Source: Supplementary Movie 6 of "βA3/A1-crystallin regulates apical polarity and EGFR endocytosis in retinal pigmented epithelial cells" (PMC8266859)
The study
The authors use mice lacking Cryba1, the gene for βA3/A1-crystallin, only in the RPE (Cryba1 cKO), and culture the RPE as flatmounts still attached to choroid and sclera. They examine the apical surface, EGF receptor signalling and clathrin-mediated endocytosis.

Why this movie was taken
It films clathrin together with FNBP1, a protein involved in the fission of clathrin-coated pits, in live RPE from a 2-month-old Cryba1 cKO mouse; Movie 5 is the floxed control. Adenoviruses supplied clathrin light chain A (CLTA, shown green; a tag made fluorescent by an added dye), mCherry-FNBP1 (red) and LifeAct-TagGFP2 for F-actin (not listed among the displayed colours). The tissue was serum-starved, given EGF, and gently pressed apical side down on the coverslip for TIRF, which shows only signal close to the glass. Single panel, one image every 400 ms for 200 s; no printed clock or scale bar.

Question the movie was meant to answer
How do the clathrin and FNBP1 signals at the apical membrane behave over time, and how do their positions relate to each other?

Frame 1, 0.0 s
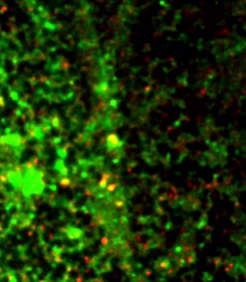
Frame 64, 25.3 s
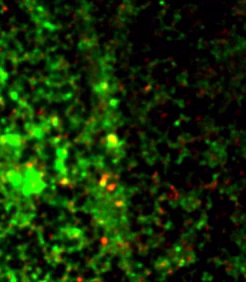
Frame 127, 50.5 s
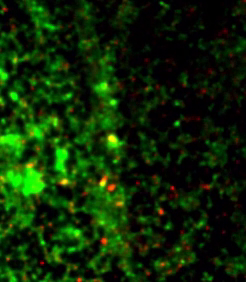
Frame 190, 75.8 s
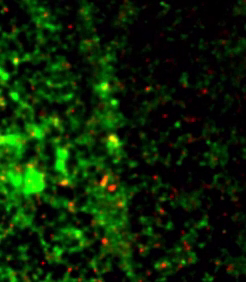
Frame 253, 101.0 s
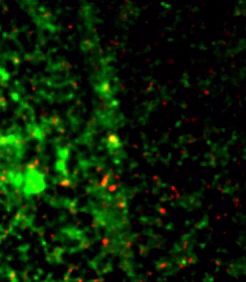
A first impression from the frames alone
Clathrin shifts between the two ends of one patch, with repeated joining and splitting. Frames: two lobes join by about 30-50 s, separate again by 76 s, the upper lobe shrinks to about 145 s, then a single rod re-forms within about 5 s. The lower end next shrinks from about 153 s while the upper part expands. The ends change in turn at a fixed site and the patch regains extent against a falling field signal. Inference: clathrin may redistribute or exchange within one platform, or neighbouring coats may take turns assembling. The movie holds only about one and a half cycles, so a rhythm is not shown.

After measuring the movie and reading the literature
Bright clathrin patch splits, then abruptly rejoins
One long-lived, micrometre-sized clathrin patch in pressed mouse eye tissue slowly develops a gap and then fills it within about one second, but the two ends were not shown to trade signal, similar fast gap-fillings occur in the control, and a shift in height could explain it.

The test that would separate clathrin remodelling from a change in height, two-angle TIRF on raw data, cannot be run on this movie. What follows is one event at one patch.

Its shape changes are real. Beside the largest clathrin mass lies a bright rod about 24 by 10 pixels, probably 2.6 by 1.1 micrometres, which stays in place for 200 s. That is far larger than a single coated pit.

Its history is simpler than first reported. Two lobes merge by about 16 s and remain joined through 76 s, when the neck is still over 90% as bright as the dimmer lobe. From about 100 s the neck weakens, reaching 46% at 144 s. From frame 367 it refills in about 1.2 s, the largest abrupt local change in this movie's green field. The upper part then widens and the lower end fades over about 30 s. Drift, splices and duplicate frames do not explain this.

The idea that clathrin shifts between the ends is not supported. Changes in the halves are essentially unrelated over the movie, with opposition only in the last episode. When the lobes join, the neck gains about 4,500 grey units while the lower part loses about 750 and the upper about 150. The surroundings lose about 4,000, but they do so over any such interval. Lobe centres are clipped, so hidden losses cannot be excluded.

One second is fast beside the 35-65 s of pit assembly in cell lines. Movement of membrane or a pigment granule in the thin TIRF layer fits the speed better: the tissue was pressed on glass and RPE is rich in melanin. This is inference; no departing granule was seen, and the red channel was inconclusive. Slow changes could be ordinary plaque remodelling, whose clathrin gains can outpace initial assembly. Deconvolution and clipping probably exaggerate the split.

A detector found the rod as the only site among 69 bright pairs in this movie. With a lower threshold it found two joining sites among 188 pairs here and two among 118 in the control, one of which also split. Those control hits were not inspected, but fast gap-filling cannot be tied to the knockout.

The source paper reports stalled pits and FNBP1 overlap, not this rod. Fluctuating plaques and large structures that split in squeezed cells are already published. Only the rejoining of persistent pieces is left as new, and it rests on one patch.

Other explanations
1. Remodelling of a plaque or of neighbouring coats (about 33%). For: fixed site, micrometre size, persistence, slow edge changes at 0-30 s and 150-180 s; plaques fluctuate prominently, and clathrin gain during plaque fluctuations is often faster than initial assembly. Against: a 1.2 s fill is faster than the pit-assembly times quoted; plaque identity is unproven. It may explain the slow parts even if motion explains the fast one.
2. Display and processing as the whole cause: clipping, Richardson-Lucy deconvolution, compression (about 10%). For: clipped centres and stated deconvolution, which may deepen a neck. Against: the step is local, the neck is unclipped beforehand and thresholds 160-220 agree on the late gap. It probably exaggerates 'two' against 'one'.
3. A clathrin carrier arriving in the gap (about 8%). For: net gain in about 1 s; a spot at (x 85, y 175) fades at frames 361-364, just before. Against: no track joins them.
4. Transfer between the ends or alternation (about 4%). For: late opposition, r about -0.47; clipping could hide losses in the lobes. Against: near-zero correlation overall, and the waist gain precedes most of the lower loss.

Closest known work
PMC9532848 (opened, passages), the nearest: large clathrin puncta and giant pits in squeezed or tense cells split into fragments that are internalised, with actin bursts. Same: mechanically loaded cells, large clathrin structures that divide. Differs: here the pieces persist and rejoin, and actin is not displayed. What is left as new is only a reversible gap at one apical RPE patch.
PMC2731173 (opened, passages): plaques are large, long-lived and fluctuate; latrunculin freezes them. Differs: cultured cells, no resolved split-and-refill in the passages read.
PMC5511353 (opened, passages): pits emerge from plaques and EGFR is recruited after EGF. Differs: HeLa, no rejoining in the passages read.
PMC13012621 (opened, passages): simulated flat-lattice clusters change number and size. Model only.
PMC13522860 (opened, passages): review of clathrin architectures; no matching event in the passages.
From memory, not openable: Yarar et al. 2005 on actin-dependent splitting and merging of clathrin structures; a lead that would further reduce novelty.

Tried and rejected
Drift, duplicates and cuts as cause: rejected. Transfer between halves by intensity and area: no overall relation. Ring as source or sink: its loss at the join (-3,992) is at the 44th percentile of all times, and 2,000 units more than uniform fading predicts (-1,868), within its scatter; ring and waist changes correlate at only -0.20, so inconclusive. Red-channel occlusion test: suggestive before and after, inconclusive at the step. My idea that the fast refill is unusual: rejected as a general claim, since the control has larger step changes (up to 173 against 96) and detector hits of the same kind. First regions in Movies 2 and 5 missed the patches and were redrawn.

